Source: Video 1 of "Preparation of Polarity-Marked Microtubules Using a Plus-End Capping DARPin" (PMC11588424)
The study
The authors describe a way to make stable microtubules from purified porcine brain tubulin with two differently bright segments, so that the two ends can be told apart in fluorescence assays. Dim seeds (3-5% labelled tubulin) are grown first; brighter extensions (10-15% labelled tubulin) are then added in the presence of a designed ankyrin repeat protein, (D1)2, meant to restrict growth to one end. Both segments are stabilised with GMPCPP. The (D1)2 is removed with the supernatant before use.

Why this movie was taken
It is the check on the labelling, a motor assay with purified proteins and no cells. HSET, a kinesin-14 motor known to be minus-end-directed, is adsorbed on the glass of a flow chamber, and the microtubules are flowed in with ATP. The only signal is AlexaFluor647-labelled tubulin, shown in grey; the motor is not visible. Single panel, spinning disk confocal, 60× objective, one frame every 5 s; printed clock 00:00 to 13:45 (min:s). Scale bar 10 µm.

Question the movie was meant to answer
Do the microtubules move on the motor-coated surface and, if so, how is any movement oriented relative to their dim and bright segments?

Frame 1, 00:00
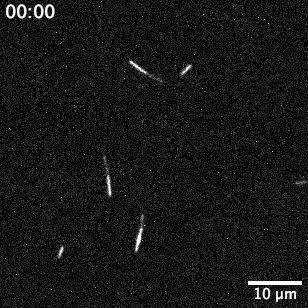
The system is a gliding assay: HSET adsorbed on glass hydrolyses ATP and pulls on microtubules landing above it. Because the motors are anchored, stepping toward a filament's minus end should push that filament the opposite way, plus end leading. GMPCPP, which tubulin hydrolyses only very slowly, prevents shrinkage, and unpolymerised tubulin should be nearly absent because the supernatant was discarded, so growth is not expected either. Any shift of a whole microtubule should therefore reflect transport, not assembly. In other work, D1-type DARPins bind the β-tubulin exposed at plus ends and block addition there. If (D1)2 did so during preparation, the bright extension was added at the minus end and the dim seed carries the plus end. The prediction is therefore gliding with the dim segment leading; bright-leading gliding would imply the opposite labelling.

At the start, three microtubules about 7 µm long each show one dim segment joined to one brighter segment, with no visible bright extension on the far side of the seed, as expected from one-ended growth. The lowest one has an extra-bright stretch partway along its extension, which may be uneven labelling or a second short microtubule lying on it. Two short, bright filaments and a faint one at the field's edge show no clear two-part pattern; they may be extension tubulin that nucleated on its own and an unextended seed, respectively. The filaments lie in focus, probably held by HSET, but a single frame cannot show whether they are moving.

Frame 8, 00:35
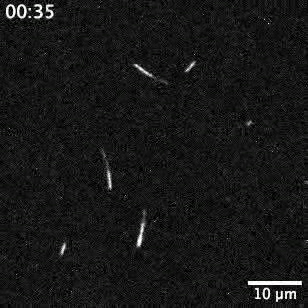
HSET is now transporting the microtubules, and all three two-segment filaments glide with the dim seed leading and the bright extension trailing. Each advances roughly 1 to 1.3 µm along its own axis in 35 s, or about 25 to 40 nm/s, with both ends and the dim-bright boundary shifting together, so this is sliding rather than growth. The filaments head in different directions, which argues against stage drift or bulk flow. With a minus-end-directed motor, this orientation puts the plus end on the seed, consistent with (D1)2 having confined extension to the minus end.

In the lowest filament, the extra-bright stretch stays in place while both ends and the dim-bright boundary move about 0.9 µm past it. Uneven labelling would travel with the filament, so a second, short microtubule probably lies over the extension and is not carried along.

The leading seed of the middle filament curves as it advances, probably because its tip swings thermally until the next anchored motor captures it. The short unpatterned filaments also glide, and the faint one has almost left the field, but they cannot report polarity. A small, faint object appears at 00:30 and remains, perhaps a short microtubule landing from solution.

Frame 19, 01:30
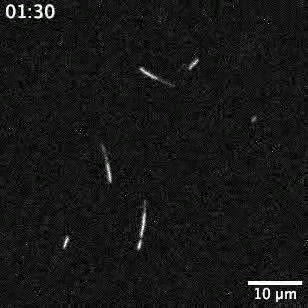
HSET keeps driving the microtubules dim seed first, at roughly 20 to 35 nm/s. The polarity reading therefore holds, and the small late arrival now glides about 1 µm too, supporting its identity as a short microtubule captured by the motors.

The lowest two-segment filament now uncovers the second microtubule suspected from its extra-bright stretch. The front microtubule's seed advances about 1.9 µm while the bright rear of the pair stays put, then slips back about 0.6 µm, and by 01:30 a narrow gap sets off a rear piece about 2 µm long. The pair's total length grows from about 7 to 9 µm, too fast and in the wrong setting for GMPCPP-tubulin assembly, and simple breakage would not add length. More likely a short bright microtubule overlapped the extension and is sliding out in the opposite direction. Surface HSET would do this if the two lie antiparallel; motors bridging them may contribute, as HSET slides antiparallel microtubules in other work (PMC13265731).

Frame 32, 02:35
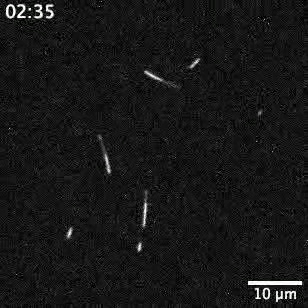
HSET carries the lower two-segment microtubule clear of its short companion, opening the gap from a sliver to about 3 µm. The front microtubule moves about 2 µm seed first and stays about 7 µm long, so separation comes from transport, not shrinkage. The rear piece creeps only about 0.4 µm the other way. That still favours two antiparallel microtubules over breakage, since a severed piece should keep its parent's polarity and gliding direction, but such slow motion is weak evidence. Perhaps few active motors hold so short a filament, or motors bridging the overlap had contributed to its earlier slip.

The middle microtubule glides seed first at about 25 nm/s, its curved seed now straighter, and the upper one at about 17 nm/s, so the plus-end-on-seed reading holds. Two short filaments keep pace at about 25 to 30 nm/s, but the short one beside the upper microtubule nearly stalls, probably tethered by inactive motors or nonspecific adhesion.

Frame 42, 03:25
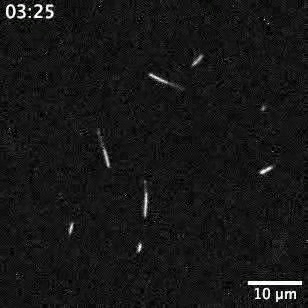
HSET captures another microtubule from solution and soon moves it. A bright filament about 2.5 µm long, absent at 03:00, lies fully formed on the right side of the field by 03:10. Landing explains that better than growth, since GMPCPP-tubulin would not assemble this fast here. It then shifts roughly 0.4 µm along its axis in 15 s, so enough active motors seem to engage almost at once. Its leading end may be slightly dimmer, but it is too short to call.

The three two-segment microtubules keep gliding seed first, at about 34 (lower), 24 (middle) and 18 nm/s (upper), further supporting plus end on seed. The short filament beside the upper one resumes at about 15 nm/s, so its earlier stall was reversible, as with a tether that let go.

The lower microtubule's former companion is now essentially still, and the gap reaches nearly 5 µm through the front filament's motion alone. This weakens the case that surface HSET drives it the opposite way. Its earlier slip may have needed motors in the overlap, or it may now be stuck.

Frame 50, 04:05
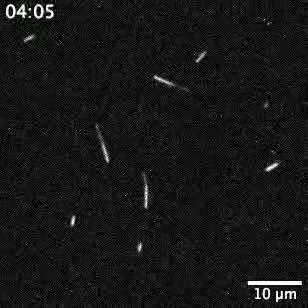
HSET recruits another microtubule from solution: a filament about 2 µm long, absent at 03:30, lies on the surface beyond the upper left of the group by 03:35. It then glides lengthwise about 1.3 µm in 30 s, so the motors again engage soon after landing. It travels nearly opposite to the short bright filament that landed on the right, which moves about 1.3 µm. These opposite paths along similar axes again argue against flow or drift, and probably reflect opposite microtubule polarity.

The three two-segment microtubules continue seed first, at about 40 (lower), 25 (middle) and 27 nm/s (upper), still placing the plus end on the seed. The upper one has sped up from about 18 nm/s, perhaps because fewer inactive motors resist it. The lower microtubule's leading seed bends as it advances, as expected if its tip swings before the next motor catches it. Its former companion remains still, probably stuck, while the gap reaches about 6.5 µm.

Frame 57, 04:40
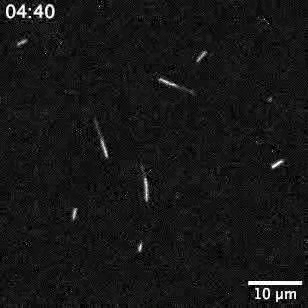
HSET continues to carry the three two-segment microtubules dim seed first, at about 37 (lower), 25 (middle) and 30 nm/s (upper), so the plus-end-on-seed reading is unchanged. Their bright rear ends advance along with the seeds, as expected for transport of whole filaments.

Short filaments travel at least as fast. The upper-left and right-hand recent arrivals, the lower-left one and the small faint one each move about 1.2 to 1.4 µm in 35 s, or 35 to 40 nm/s. Even a microtubule about 2 µm long or less therefore seems to engage enough motors for steady gliding. This weakens the earlier suggestion that short length alone slowed the lower microtubule's companion, which remains still while the gap reaches about 7.5 µm. Local sticking is more likely.

The short filament beside the upper microtubule has stalled again while its neighbour glides on. This stop-and-go suggests a local tether, perhaps an inactive motor, rather than a general loss of ATP or motor activity.

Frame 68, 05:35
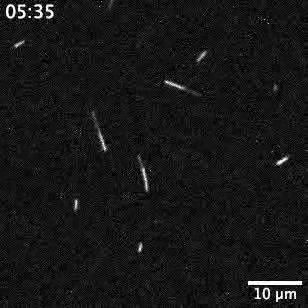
HSET keeps gliding the three two-segment microtubules dim seed first, at about 35 (lower), 27 (middle) and 22 nm/s (upper). Lengths and dim-bright boundaries are preserved, so the plus-end-on-seed reading stands.

Short filaments now diverge. The small faint one and the lower-left one advance at roughly 44 and 30 nm/s, but the right-hand arrival slows to about 19 nm/s, and the upper-left one moves about 0.6 µm, mostly before 05:10, then almost stops. My earlier description of their gliding as steady was too strong. With few motors beneath so short a microtubule, one inactive motor or sticky patch could probably brake it. ATP depletion is unlikely, since neighbours maintain their speed. The filament beside the upper microtubule and the lower one's former companion remain stationary.

A dim microtubule end enters at the field's upper edge by about 05:05 and reaches farther in by 05:35. It is probably gliding in; if a bright segment follows, it would be another seed-leading filament, but too little is visible to call.

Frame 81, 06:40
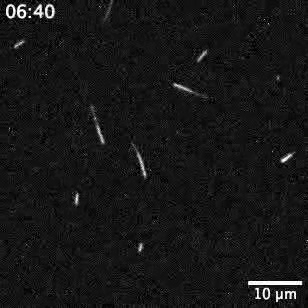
HSET continues to carry the three two-segment microtubules dim seed first, at about 37 (lower), 18 (middle) and 24 nm/s (upper), so the plus end still maps to the seed. The lower filament is also being steered: its leading seed heads off at an angle and the bright extension follows through the turn, leaving the whole filament gently curved. Probably the free tip was captured off-axis, and motors along its length held the body to that track.

A new microtubule glides in from the upper edge at about 40 nm/s, confirming the earlier guess. About 4 µm is now visible, all fairly dim, so its trailing segment still cannot be called.

The lower-left and small faint filaments slow to about 18 and 28 nm/s, while the upper-left one, the filament beside the upper microtubule and the former companion stay still. Since the lower filament and newcomer keep near-top speed, local drag or sticking explains this better than falling ATP.

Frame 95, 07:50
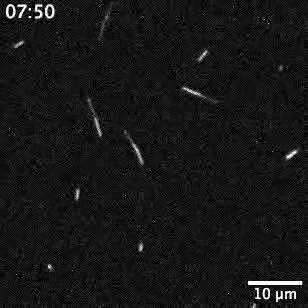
HSET keeps transporting the three two-segment microtubules dim seed first, at about 35 (lower), 22 (middle) and 26 nm/s (upper), so the plus end still maps to the seed. The lower filament's bright extension follows its seed through the turn and the body straightens somewhat, as expected when motors along its length hold the rear to the path set by the tip.

The newcomer glides on at roughly 45 nm/s and now shows about 7 µm, all dim. It could be a long unextended seed, or a bright segment may still lie outside the field; it cannot yet test polarity.

The right-hand and lower-left short filaments creep at about 15 nm/s and the small faint one at 27, while the other three remain still. The unequal speeds still favour local drag over falling ATP.

A very short microtubule appears at lower left by 07:50, probably landing from solution. Another end shows at the lower edge; whether it landed or glided in is unclear.

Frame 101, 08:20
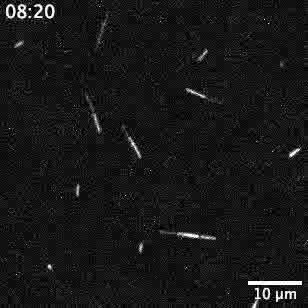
The HSET-coated surface captures a much longer microtubule. Only a faint trace is present beside the stationary former companion at 08:05, and a filament about 10 µm long lies there at 08:10, so it landed preassembled. Its dim, very bright and intermediate stretches, with a slight notch between the last two by 08:20, suggest two microtubules overlapping or joined end to end, though one unevenly labelled filament is possible. The bright stretch may shift slightly toward the dim end, but the outer ends barely move, so gliding direction is not yet clear.

The three two-segment microtubules keep gliding seed first, at about 40 (lower), 27 (middle) and 27 nm/s (upper), still placing the plus end on the seed. The newcomer from the upper edge advances about 2 µm and now shows both ends with no bright extension, so it is probably an unextended seed and cannot test polarity.

The filament at the lower edge emerges gradually, favouring gliding in over landing; its visible end is fairly bright, but too little shows to call. The tiny lower-left arrival stays put, while the right-hand short filament recovers to about 25 nm/s, again suggesting reversible drag.

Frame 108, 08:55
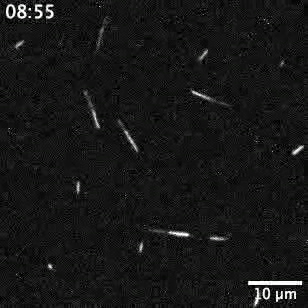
HSET now pulls apart the assembly that landed beside the former companion, showing it was two microtubules rather than one unevenly labelled filament. The front one glides about 1.8 µm (roughly 50 nm/s), dim end leading and very bright stretch trailing. The rear piece starts the opposite way at about 45 nm/s, widening the notch to nearly 4 µm. Breakage would leave both pieces with the same polarity, so this motion points to antiparallel partners, each probably carried by surface HSET; any overlap motors could have helped only at first. The rear piece now shows a faint curved leading tip, perhaps its own seed. The very bright stretch keeps its length after separation, so overlap between these two did not cause its brightness.

The front microtubule adds another dim-leading example. The original three continue seed first, at about 38 (lower), 20 (middle) and 30 nm/s (upper). The unextended-looking newcomer slows to roughly 12 nm/s, again suggesting local drag, because its neighbours keep moving.

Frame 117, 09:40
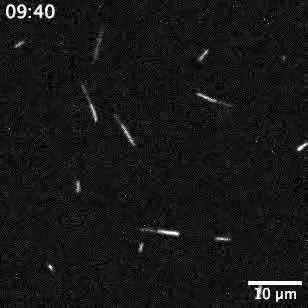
HSET carries the two separated microtubules farther apart, widening their gap from about 4 to nearly 7 µm. The front one keeps gliding dim end first at about 40 nm/s with its very bright stretch trailing, while the rear piece moves the opposite way, slowing to roughly 25 nm/s. Continued motion so far apart rules out motors in an overlap as the present drive and strengthens surface transport of oppositely oriented filaments. The rear piece's curved tip is no longer visible as a bend, perhaps straightened by motor capture or too dim to detect, so calling it a seed remains a guess.

The original three still travel seed first, their bright rears advancing at about 23 to 30 nm/s. The uniformly dim newcomer recovers to about 50 nm/s on average, faster in the later part, so its slowdown was reversible and ATP is not limiting. The right-hand filament starts to leave the field, whereas several short ones stay stalled or nearly so, consistent with local sticking.

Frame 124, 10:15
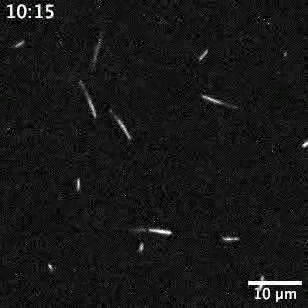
HSET moves the separated pair apart still faster, widening their gap from nearly 7 to about 9.5 µm. The front microtubule holds about 42 nm/s, dim end leading and very bright stretch trailing, while the rear piece recovers from roughly 25 to nearly 40 nm/s in the opposite direction. Its slowing was therefore temporary, probably local drag, and oppositely oriented filaments can be transported equally well. The rear piece shows no clear dim lead, so it still cannot report polarity.

The original three continue seed first at about 23 to 35 nm/s, again placing the plus end on the seed. The right-hand filament, now leaving the field, also regains about 30 nm/s, whereas several short ones stay put. With recovery and stalling side by side, ATP supply is unlikely to be limiting.

The lower-edge filament advances into the field, supporting gliding rather than landing. Its leading end looks fairly bright, but with its rear hidden by the scale bar and label, it may be a seedless filament or bright-leading; it cannot be called yet.

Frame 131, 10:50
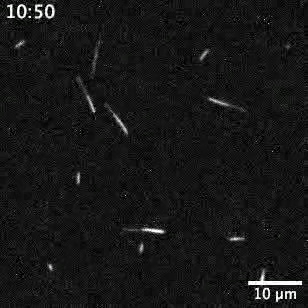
HSET keeps transporting the microtubules with polarity intact. The original three advance seed first at about 28 to 36 nm/s, and the later dim-leading microtubule moves at about 37 nm/s with its very bright stretch trailing, so all four still place the plus end on the dim segment. Its former partner moves oppositely at about 33 nm/s, widening their gap from about 9.5 to 12 µm.

The lower-left short filament, which had been creeping, now glides about 1.3 µm, or 36 nm/s. This recovery fits release from a local tether and again argues against failing ATP. The former companion and the tiny arrival stay fixed, probably stuck, while the right-hand filament leaves the field.

The uniformly dim newcomer, at about 42 nm/s, nears an original filament travelling roughly the opposite way, so their paths may cross. The lower-edge filament advances about 1.1 µm with a bright leading end. No dim trailing segment is evident, so it may be short and seedless, but the scale bar still prevents a polarity call.

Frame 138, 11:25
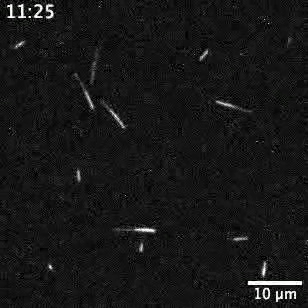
HSET carries the filament from the lower edge far enough to expose its rear, settling an open question. It glides about 1.5 µm (43 nm/s) and proves to be a short microtubule, about 2.8 µm long, bright along its whole length, with its leading third somewhat dimmer and no dim segment trailing. It is therefore no evidence for bright-leading transport. The leading fade is far weaker than the step between seed and extension elsewhere, so it may come from a very short, blurred seed or from uneven labelling; the filament probably grew from bright tubulin without a seed, and it cannot report polarity firmly.

All four clearly two-segment microtubules still travel dim end first: the original three at about 20 to 40 nm/s, and the later very bright one at about 45 nm/s. The plus end thus still maps to the seed. That last filament's former partner slows to roughly 20 nm/s but continues the opposite way, so their gap reaches about 14 µm.

The lower-left short filament also drops back to about 16 nm/s, so its release was temporary. The uniformly dim newcomer now glides alongside an oppositely moving original, at about 30 nm/s, without contact. Fast, slow and stationary filaments together still suggest local drag rather than ATP loss.

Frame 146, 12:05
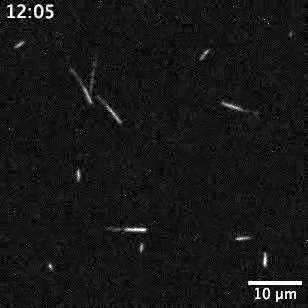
HSET still carries every clearly two-segment microtubule dim end first. The original three advance at about 26 to 33 nm/s, and the very bright-tailed one at about 43 nm/s with both ends moving together, so the plus end keeps mapping to the seed. That filament's former partner slows further, to roughly 15 nm/s, while their gap reaches about 16.5 µm.

The uniformly dim newcomer glides about 1.5 µm (nearly 40 nm/s), bringing its leading tip to or very near the bright rear of an original microtubule travelling almost the opposite way. Neither visibly slows or turns. HSET can link and slide microtubules in other work, but nothing here shows such coupling; each still appears to be driven by motors on the glass.

The short seedless-looking filament from the lower edge continues at about 43 nm/s, whereas the lower-left one stalls again and several other short ones stay fixed. Local sticking still explains this better than ATP loss.

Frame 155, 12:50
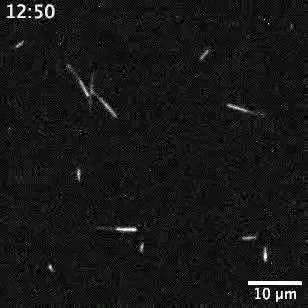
HSET on the glass now carries the uniformly dim microtubule across the contact zone between two original filaments. By 12:50 its leading tip emerges beyond the bright rear of one original, while the seed tip of the other reaches its side. The dim filament's trailing end advances about 1.8 µm (40 nm/s), and the two originals keep moving roughly the opposite way at about 25 to 30 nm/s. None visibly stalls, turns or is dragged along, so any cross-linking by HSET is too weak or brief to override the surface motors.

All four clearly two-segment microtubules still lead with the dim segment, keeping the plus end mapped to the seed. The very bright-tailed one holds about 42 nm/s; its former partner recovers to roughly 23 nm/s, stretching their gap to about 19.5 µm.

The short, bright filament from the lower edge slows from 43 to about 21 nm/s, while several other short ones remain stuck. Because neighbours keep speed, local drag remains likelier than ATP loss.

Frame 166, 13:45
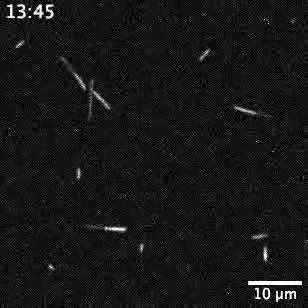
HSET keeps sliding filaments past one another, and the dim microtubule passes farther through the contact zone at about 35 to 40 nm/s. One original draws its bright rear clear of it. The oppositely moving original pushes its seed into the dim filament at about 36 nm/s, and the seed most likely turns to run alongside it rather than crossing. The bright extension has reached the contact point, so nearly all of the roughly 3 µm seed must lie beyond it, yet no seed shows on the straight path across. Instead the dim filament brightens on its trailing side of the contact, the brightening spreads backward against that filament's own travel, and by 13:45 two strands seem just resolvable there. The moving filament is probably acting as a barrier that bends the free seed tip, with the next surface motors capturing it in its new direction; HSET bridging the antiparallel pair could help, but the motor is not visible. Neither the dim filament nor the turning original's rear slows, so any cross-linking remains too weak to arrest them.

The very bright-tailed microtubule (about 37 nm/s) and its former partner (about 35) stretch their gap to roughly 23 µm. The short, bright filament from the lower edge has now stopped, like several other short ones, so local sticking still fits better than ATP loss.

To the end, all four clearly two-segment microtubules glide dim end first. Given HSET's known minus-end directionality, this places plus ends on the seeds and supports (D1)2-restricted extension at the minus end.

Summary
HSET anchored on glass uses ATP to step toward microtubule minus ends, so each filament should be pushed plus end first. GMPCPP prevents shrinkage and free tubulin should be nearly absent, so whole-filament displacement reports transport. Three microtubules with a dim seed and a bright extension were gliding by 00:35 and continued to 13:45, at about 25 nm/s (upper and middle) and 35 nm/s (lower), seeds leading and lengths preserved. Their different headings, and stuck filaments that stayed put for minutes, argue against drift or flow.

The surface captured short filaments around 03:10 and 03:35, and both soon glided. A short companion overlapping the lower microtubule from the start separated from it by 01:30, slipped back just under 1 µm in all, then stuck. A longer assembly landed at 08:10 and split by 08:55 into two microtubules moving oppositely, about 23 µm apart by the end; the front one was a fourth dim-leading filament. A uniformly dim microtubule entered from about 05:05 and from about 12:05 slid past the rear of one original, while the seed of another met its side and probably turned to run along it. Several short filaments stalled while neighbours moved, pointing to local sticking rather than ATP loss.

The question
The movie answers clearly on movement and orientation: microtubules glide, and all four clearly two-segment ones move dim segment first, bright segment trailing. Frames 00:00, 04:05, 07:50, 10:50 and 13:45 show this for the original three; 08:55 to 13:45 show it for the fourth. No clearly bright-leading filament appears.

The polarity conclusion is partly inferential. Given HSET's known directionality, the plus end lies on the dim seed and the bright extension at the minus end, as expected if (D1)2 blocked plus-end growth. Four filaments cannot give a labelling error rate, filaments without a clear two-part pattern are uninformative, and no preparation without (D1)2 is shown for comparison.

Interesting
1. Two overlapping pairs separated by sliding. The 08:10 pair was probably antiparallel (fairly confident, since both parts kept moving oppositely); the earlier pair is less certain because its companion stuck. HSET bridging may have formed the pairs, or they may have associated in the preparation. Test: image the stock without motor, and label HSET to look for it in overlaps.

2. Short filaments often stalled, some reversibly, while longer ones kept moving. Having fewer active motors to overcome one inactive motor or sticky patch could explain this (moderately confident; few filaments). Kinesin-14 tails binding the microtubule have also been proposed to act as a brake (PMC13265731). Test: vary HSET density and surface blocking, compare a tailless construct, and plot pausing against length.

3. The dim microtubule slid past two others without visible arrest, so HSET cross-links there were absent, weak or brief (confident about the passage, unsure of the cause). The second original's seed does not appear on the far side; it probably bent to run antiparallel alongside the dim filament (fairly confident). Simple deflection of a free tip by a barrier, or guidance by HSET bridging the pair, could do this. Test: record longer at higher magnification, add soluble labelled HSET, and compare an HSET construct lacking the tail's microtubule-binding site.

